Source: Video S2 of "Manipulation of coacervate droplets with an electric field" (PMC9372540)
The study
The authors make cell-free droplets by mixing two oppositely charged molecules, the polycation PDDA and ATP. The dense polymer-rich phase is collected, moved into deionized water and vortexed into droplets, which the authors call stabilized. They then test what electric fields do to these droplets.

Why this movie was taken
It belongs to the direct-current (DC) field experiments. Droplets in water sit on the PVP-treated cover glass of a square well with copper-tape electrodes on its walls (about 7.3 mm apart). The field is 13.7 V/cm, directed left to right (positive to negative). Single-panel brightfield view, no fluorescent marker. The red to pink lines are overlaid tracks of individual droplets; in the matching figure, track colour encodes instantaneous speed, but no colour key is seen in the first or last frame. Scale bar 100 µm. Frame interval is not given; the matching figure shows tracks over 10 s, but it is unsure whether this movie spans the same time. The small dark specks are not identified by the paper.

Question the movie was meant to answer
How do individual droplets of different sizes behave in a steady DC field?

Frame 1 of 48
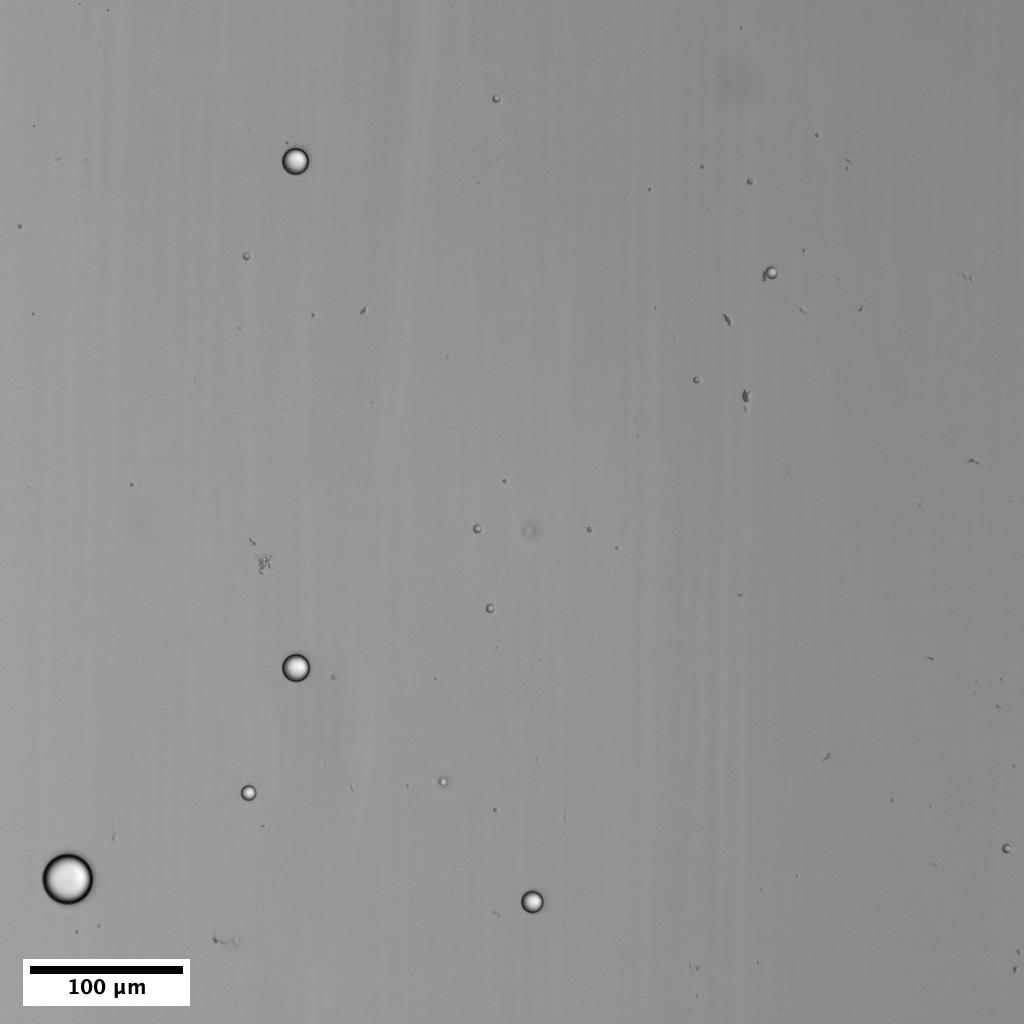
These are cell-free model compartments: dense droplets of PDDA, a polycation, and ATP, a small multivalent anion, held together by ionic pairing and by the entropy gained as small counterions are released. Without a membrane, such droplets normally fuse when they touch. In other work, moving PDDA-ATP droplets into deionized water strips small ions from their surface, so PDDA and ATP probably pair tightly into a thin crosslinked skin; that skin, rather than charge repulsion, is thought to block fusion, although the surface stays positive, near +25 mV (PMC11338219).

The DC field tests that surface charge. A droplet with net positive charge should be pulled toward the negative electrode while its mobile counterions are pulled the other way. With a thin ion cloud, classical electrophoresis of solid particles predicts a speed independent of size. Size dependence would point to something more, such as a liquid droplet whose interface can slide, drag near the glass, or uneven surface charge. Flow along the glass could also carry droplets; the PVP coating probably limits it.

The droplets now sit well apart, from a few micrometres to about 32 µm across. The larger ones have round outlines, as expected where interfacial tension sets shape. A few blurred ones probably lie at another height. No tracks are drawn yet, and one frame cannot show whether anything is moving.

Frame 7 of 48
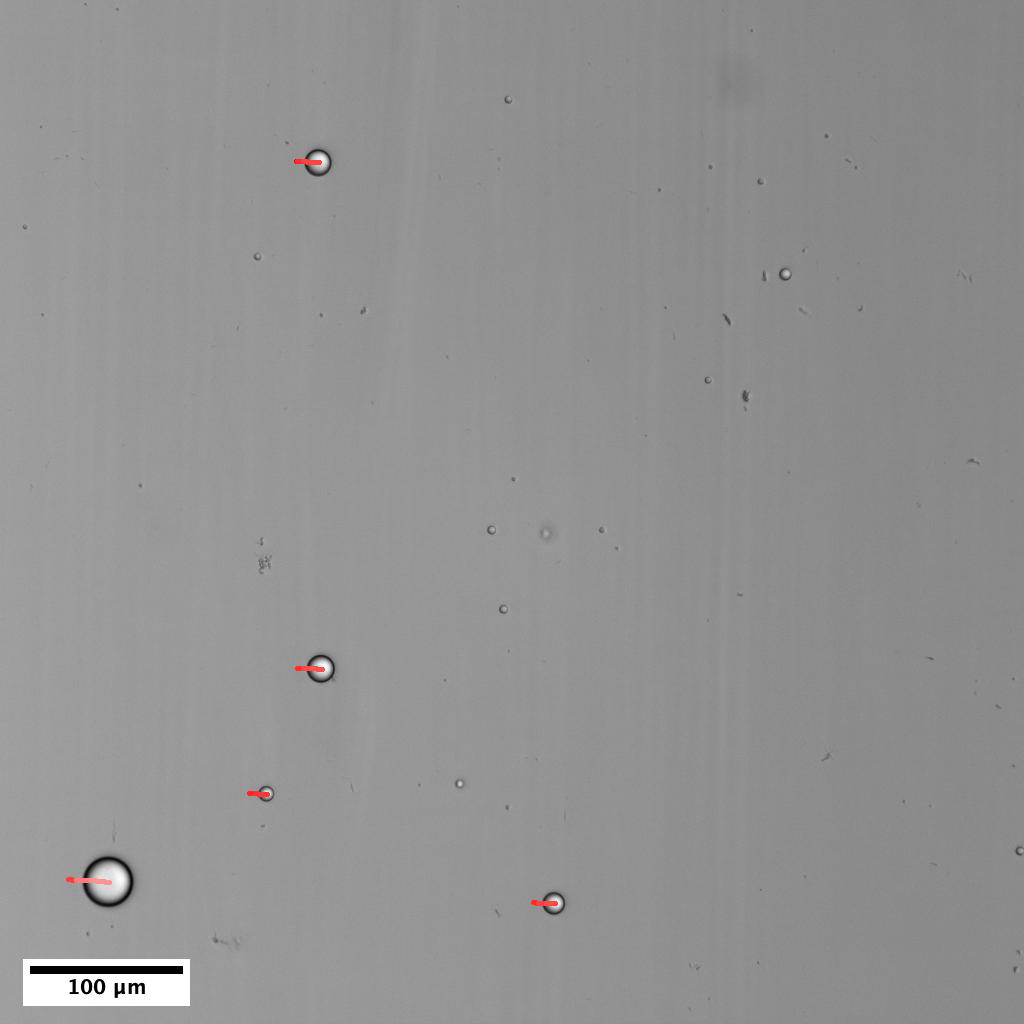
The droplets start migrating partway through this interval, all toward the negative electrode, as expected if they carry net positive charge, probably from excess PDDA at their surfaces. They stay put through frame 4 and move from frame 5, which suggests the field was switched on about then. The start is not instantaneous: the 32 µm droplet steps about 5, then 10, then 12 µm per frame. Droplet inertia should die out far faster than that, so the drive itself is probably still building up, as a rising voltage, a slowly charging interface or a wall-driven flow spreading into the water.

Migration depends on size: the 32 µm droplet has travelled about 27 µm, the two 17-18 µm droplets about 15-16 µm, the 10 µm one about 11 µm, and smaller ones mostly 5-10 µm. A uniform flow would carry all equally, so it cannot explain this spread, though it could add to the motion. Thin-cloud electrophoresis of solid particles does not predict it either. Less drag farther from the glass, higher surface charge on larger droplets, or a mobile liquid interface could contribute. Several dark specks stay still, probably stuck to the glass. The large droplets remain round, so the field moves them without visibly deforming them.

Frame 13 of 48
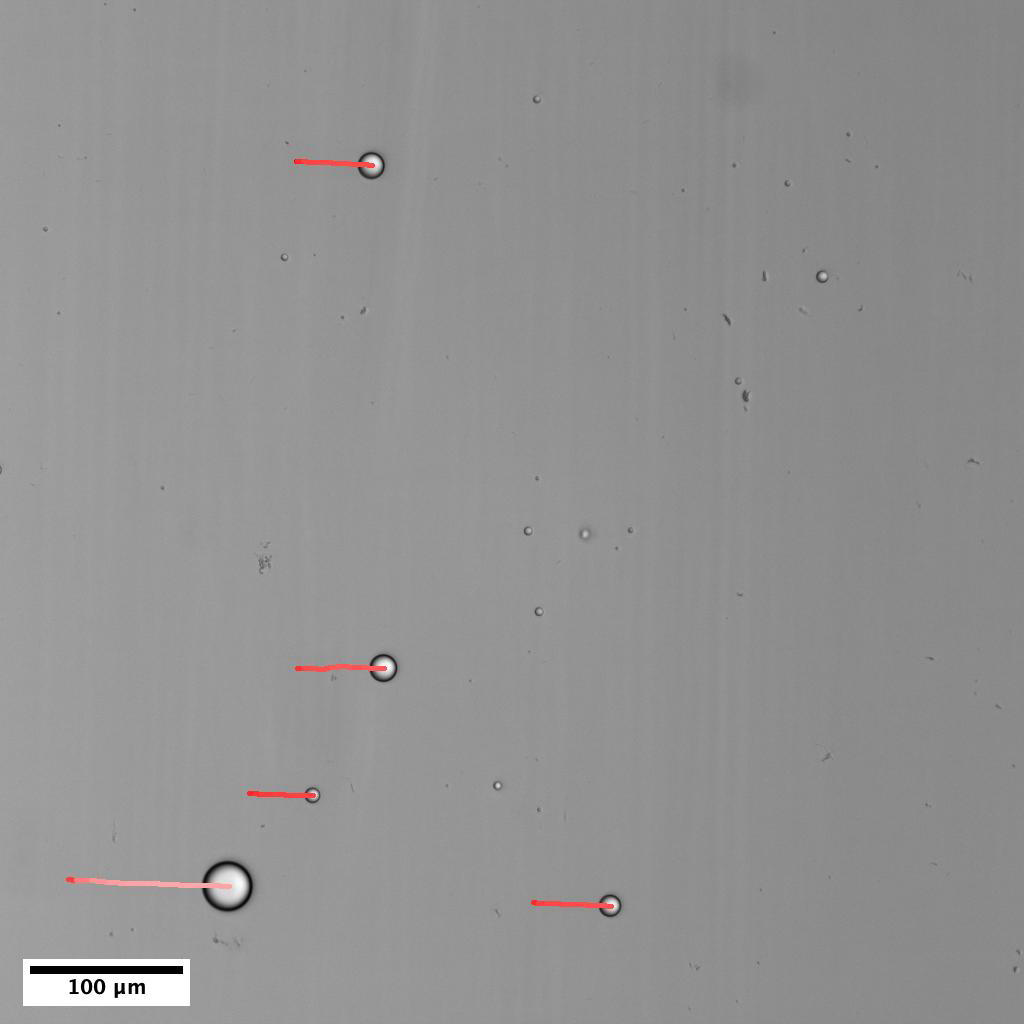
The droplets settle into steady migration toward the negative electrode, consistent with electrical drive and viscous drag in balance. The 32 µm droplet levels off at about 13 µm per frame by frame 8, and smaller ones approach their steady speeds by about frame 10, so the start-up lasted several frames. The largest then neither slows nor stretches, which argues against a brief start-up surge or gradual loss of surface charge.

The size dependence persists: about 78 µm for the largest droplet, 35-41 µm for those of 15-18 µm, 30 µm for the 10 µm one and mostly 15-25 µm for smaller ones. The 15 µm droplet slightly outpaces one of the 17-18 µm pair, so size is not everything. An out-of-focus small droplet covers 27 µm, at least as far as similar focused ones, weakly arguing against height as the main cause. A mobile charged interface remains plausible: peptide coacervates elsewhere also migrate faster in proportion to their radius, explained by their liquid nature (PMC11053090). No internal flow is visible here.

The other 17-18 µm droplet sidesteps about 2 µm past a stationary speck around frames 8-9, then returns to its line without slowing. The speck shifts as it passes, so the droplet probably travels close to the glass.

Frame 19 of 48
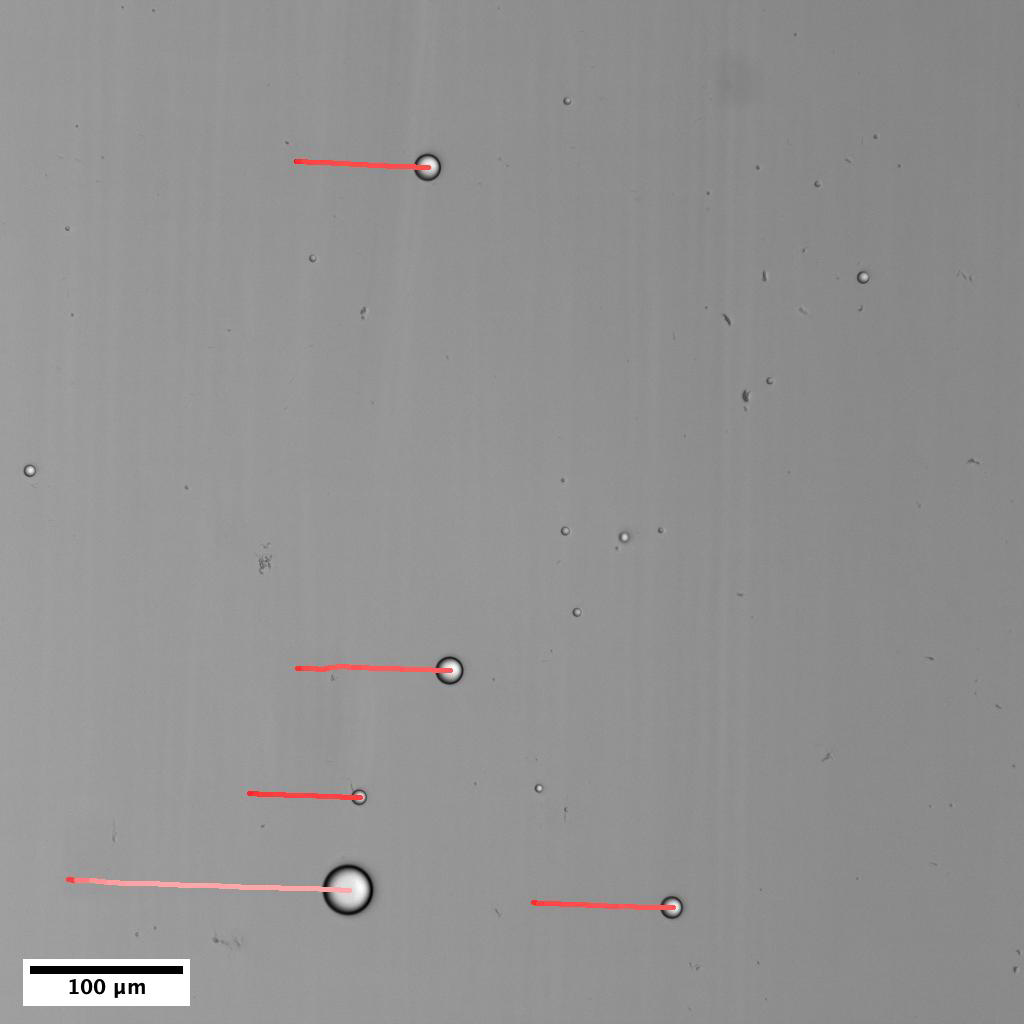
The droplets keep drifting steadily toward the negative electrode. The 32 µm droplet covers another 78 µm with no visible stretching, the 15-18 µm ones 37-43 µm, and the 10 µm one about 31 µm. Many specks of only a few micrometres, perhaps tiny droplets, advance 13-20 µm, so speed does not fall toward zero with size. A shared baseline from ordinary electrophoresis or slow flow may underlie an extra, size-dependent part.

The largest droplet is now nearly level with the 10 µm one, surfaces about 40 µm apart, yet the small one neither speeds up nor veers visibly. That weak coupling fits electrophoresis: counterions pull surrounding water backward, so theory predicts that the disturbance fades faster than around a droplet pulled by a force such as gravity.

A blurred small droplet has sharpened, probably by settling or rising, while keeping pace with its similarly small neighbours, again weakly arguing against height as the main cause.

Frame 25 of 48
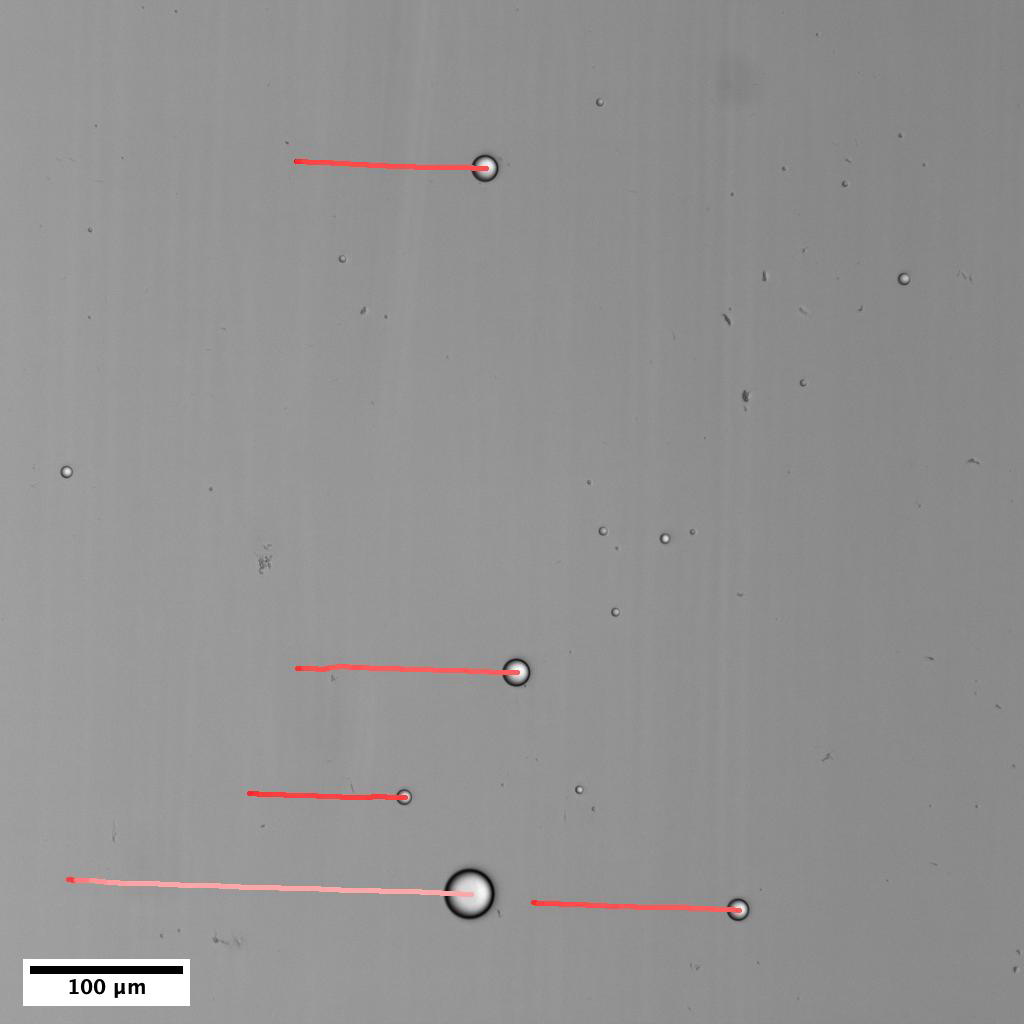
The largest droplet overtakes the 10 µm one while barely disturbing it. It covers another 79 µm, going from nearly level to about 43 µm ahead, while its neighbour advances about 30 µm, as before. At closest approach the neighbour slows by less than a tenth for about three frames and shifts under half a micrometre away. This strengthens the case for weak flow coupling, at least at 40 µm surface separation.

Size still ranks speeds, but position matters too. Droplets of about 5 µm move 19-22 µm far from the largest droplet, toward one side of the view, and slightly larger ones move 25-27 µm nearer to it; among small droplets the trend persists when size is taken into account. The 17-18 µm pair splits the same way (37 and 43 µm). A slight variation in field or background flow across the well could cause this. The 15 µm droplet has also quickened, covering 37, 40 and now 43 µm in successive six-frame intervals, more than the pair gained, so its lead is not fixed by size or charge alone.

The largest droplet is now closing on the 15 µm one ahead, centres 211 then 175 µm apart. Their paths differ sideways by less than their summed radii, so contact could eventually test whether the stabilized interface resists fusion.

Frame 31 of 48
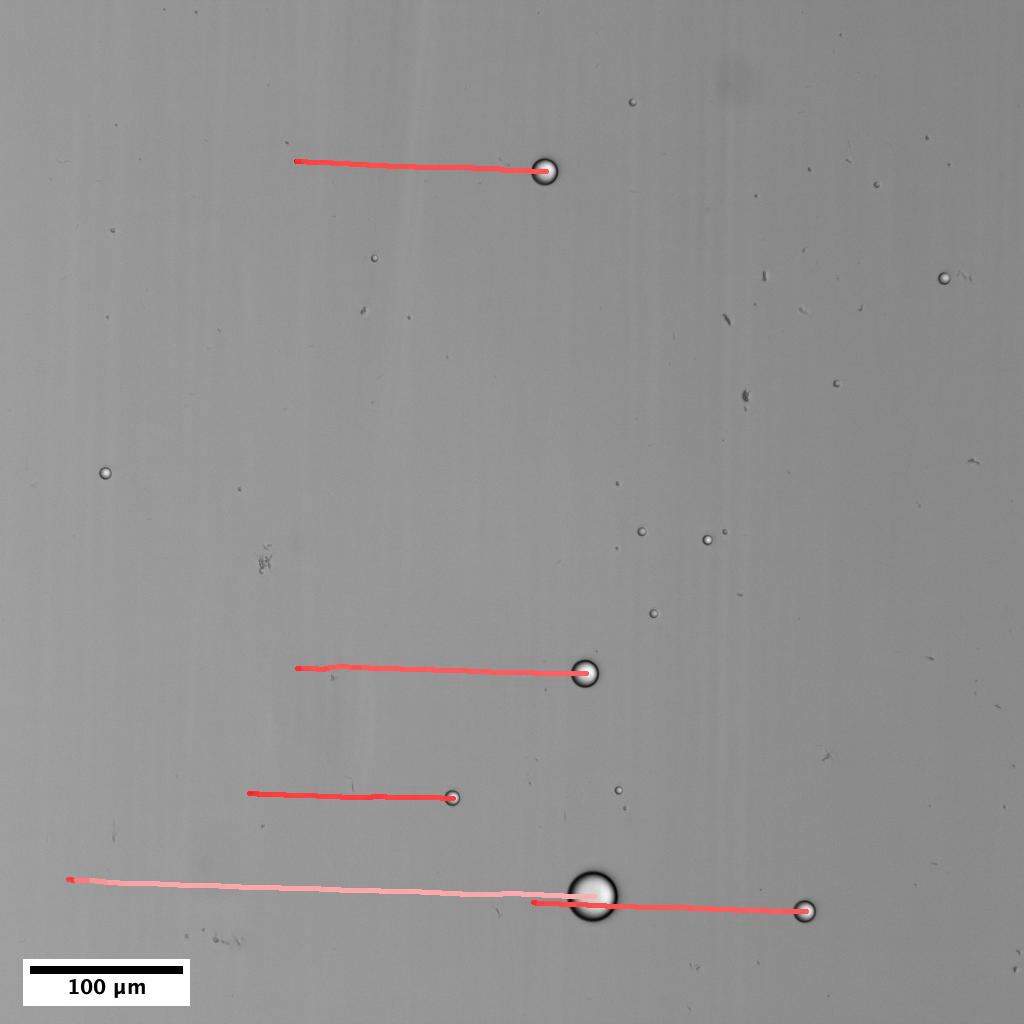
The largest droplet keeps gaining on the 15 µm one. It covers about 80 µm while the smaller advances 44 µm, so their centres close from 175 to 139 µm. The large droplet now crosses where the smaller one began; only its outline meets the drawn track, and the droplets themselves remain well apart. The smaller one changes neither speed nor path visibly. At this rate they would probably still be just short of contact when the movie ends, so the fusion test may not come.

As the large droplet's edge passes over a stationary speck, around frames 26-27, its path shifts about 1 µm away from the speck without slowing, and the speck changes its tilt but stays in place. If the speck is anchored to the glass, the droplet is close enough to the surface to feel it, probably gliding over a thin water layer rather than sticking.

Elsewhere the ranking by size and position persists: the 17-18 µm pair moves 39 and 45 µm, the 10 µm droplet 31 µm, and those of about 5-7 µm 20-28 µm. Such persistence favours stable droplet properties and surroundings over transient charging.

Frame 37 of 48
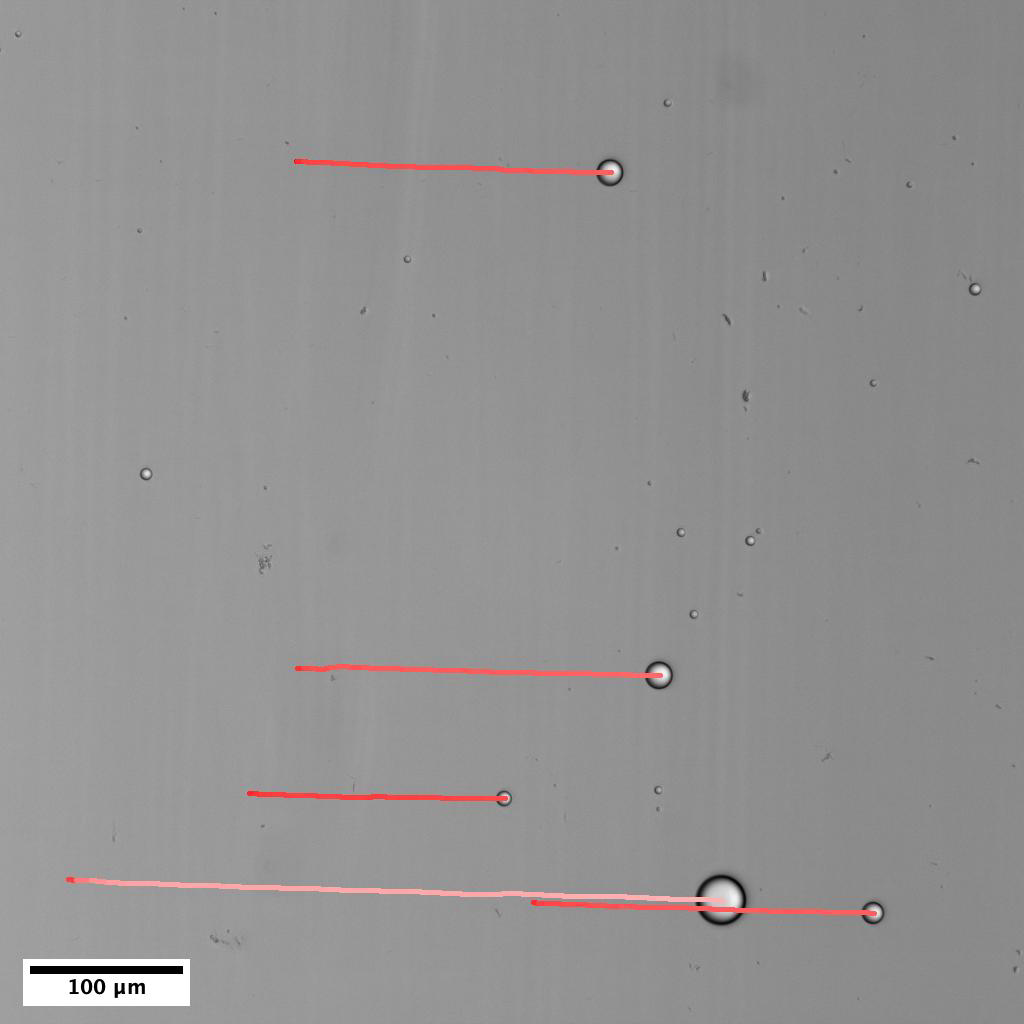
The size dependence now shows between close neighbours: droplets of about 5 µm gain on smaller companions beside them in two places, advancing 26-27 µm against 21-22 µm. Variation in field or background flow across the well can hardly explain differences over such short distances, although height could still contribute.

One droplet of about 8 µm meets a stationary speck, bends about 7 µm sideways around it and continues, covering only about 20 µm forward while a similar droplet elsewhere covers 27 µm. If the speck is on the glass, this droplet travels close to the surface and is obstructed without wetting or sticking to it.

The largest droplet covers about 83 µm and the 17-18 µm pair 42 and 48 µm, slightly more than before, so "constant speed" was only approximate; slight warming or a changing local field are possible causes. It is now 99 µm, centre to centre, behind the 15 µm droplet, which still advances 44 µm, undisturbed.

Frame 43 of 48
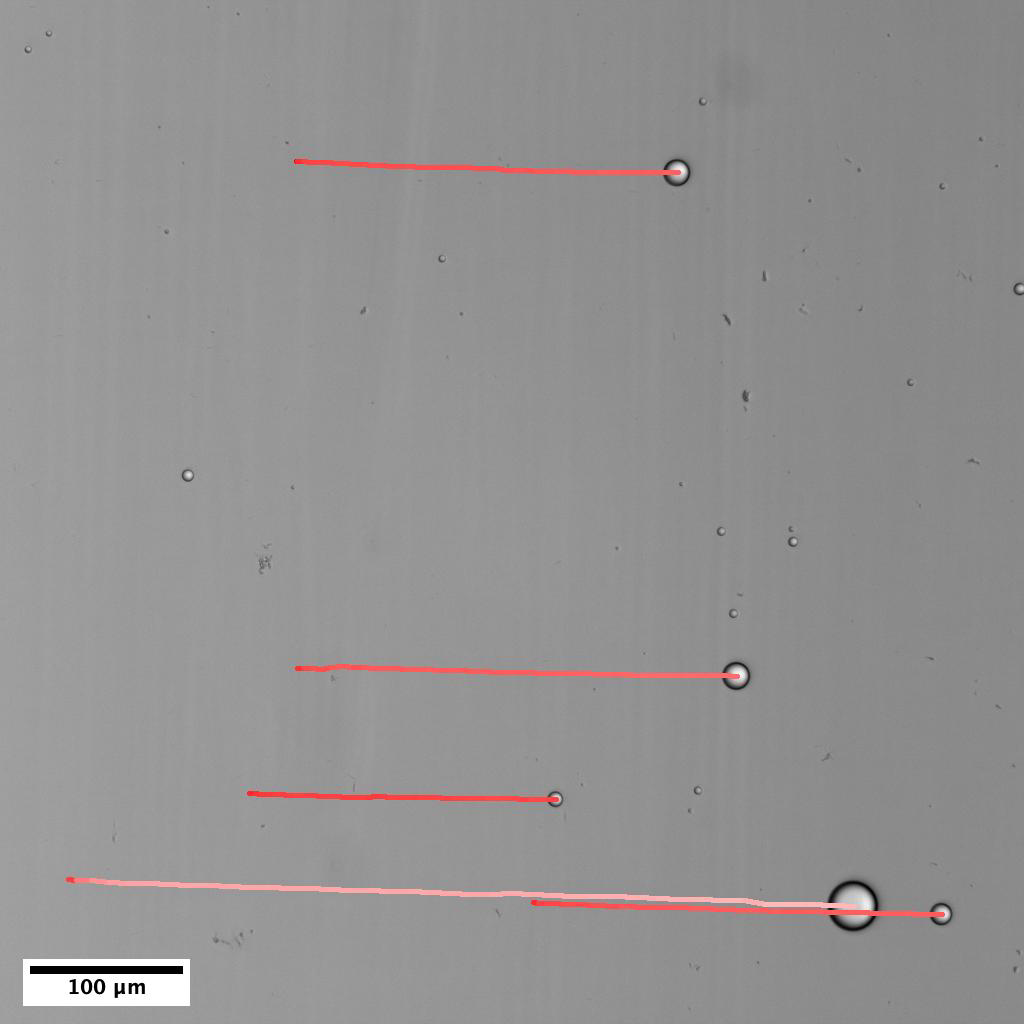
The droplets continue toward the negative electrode, still ranked by size: about 86 µm for the largest, 43 and 50 µm for the 17-18 µm pair and 33 µm for the 10 µm one. The late quickening is unequal. Compared with the preceding twelve frames, the pair and the 10 µm droplet move 11-13% faster over the last twelve, the largest about 6%, and the 15 µm droplet and several small ones only 1-4%. Uniform warming of the water would speed all alike, so a slow local change in field or background flow fits better.

A droplet of about 6-7 µm passes its smaller companion, their centres about 8 µm apart at frame 42-43, and they do not fuse. The faster one holds its speed and course, but the companion shifts about 1.3 µm sideways away from it, so coupling is weak rather than absent at a gap of a few micrometres. The droplet that bent around a speck regains speed, covering about 29 µm, so the encounter left no lasting hold or measurable charge loss.

The largest droplet sidesteps about 2 µm at frame 39, just as a small stationary speck comes under it, and hardly slows. It probably rides close enough to the glass to be nudged by it. It is now about 58 µm, centre to centre, behind the 15 µm droplet and nearly in line, so near-contact by the last frame is possible.

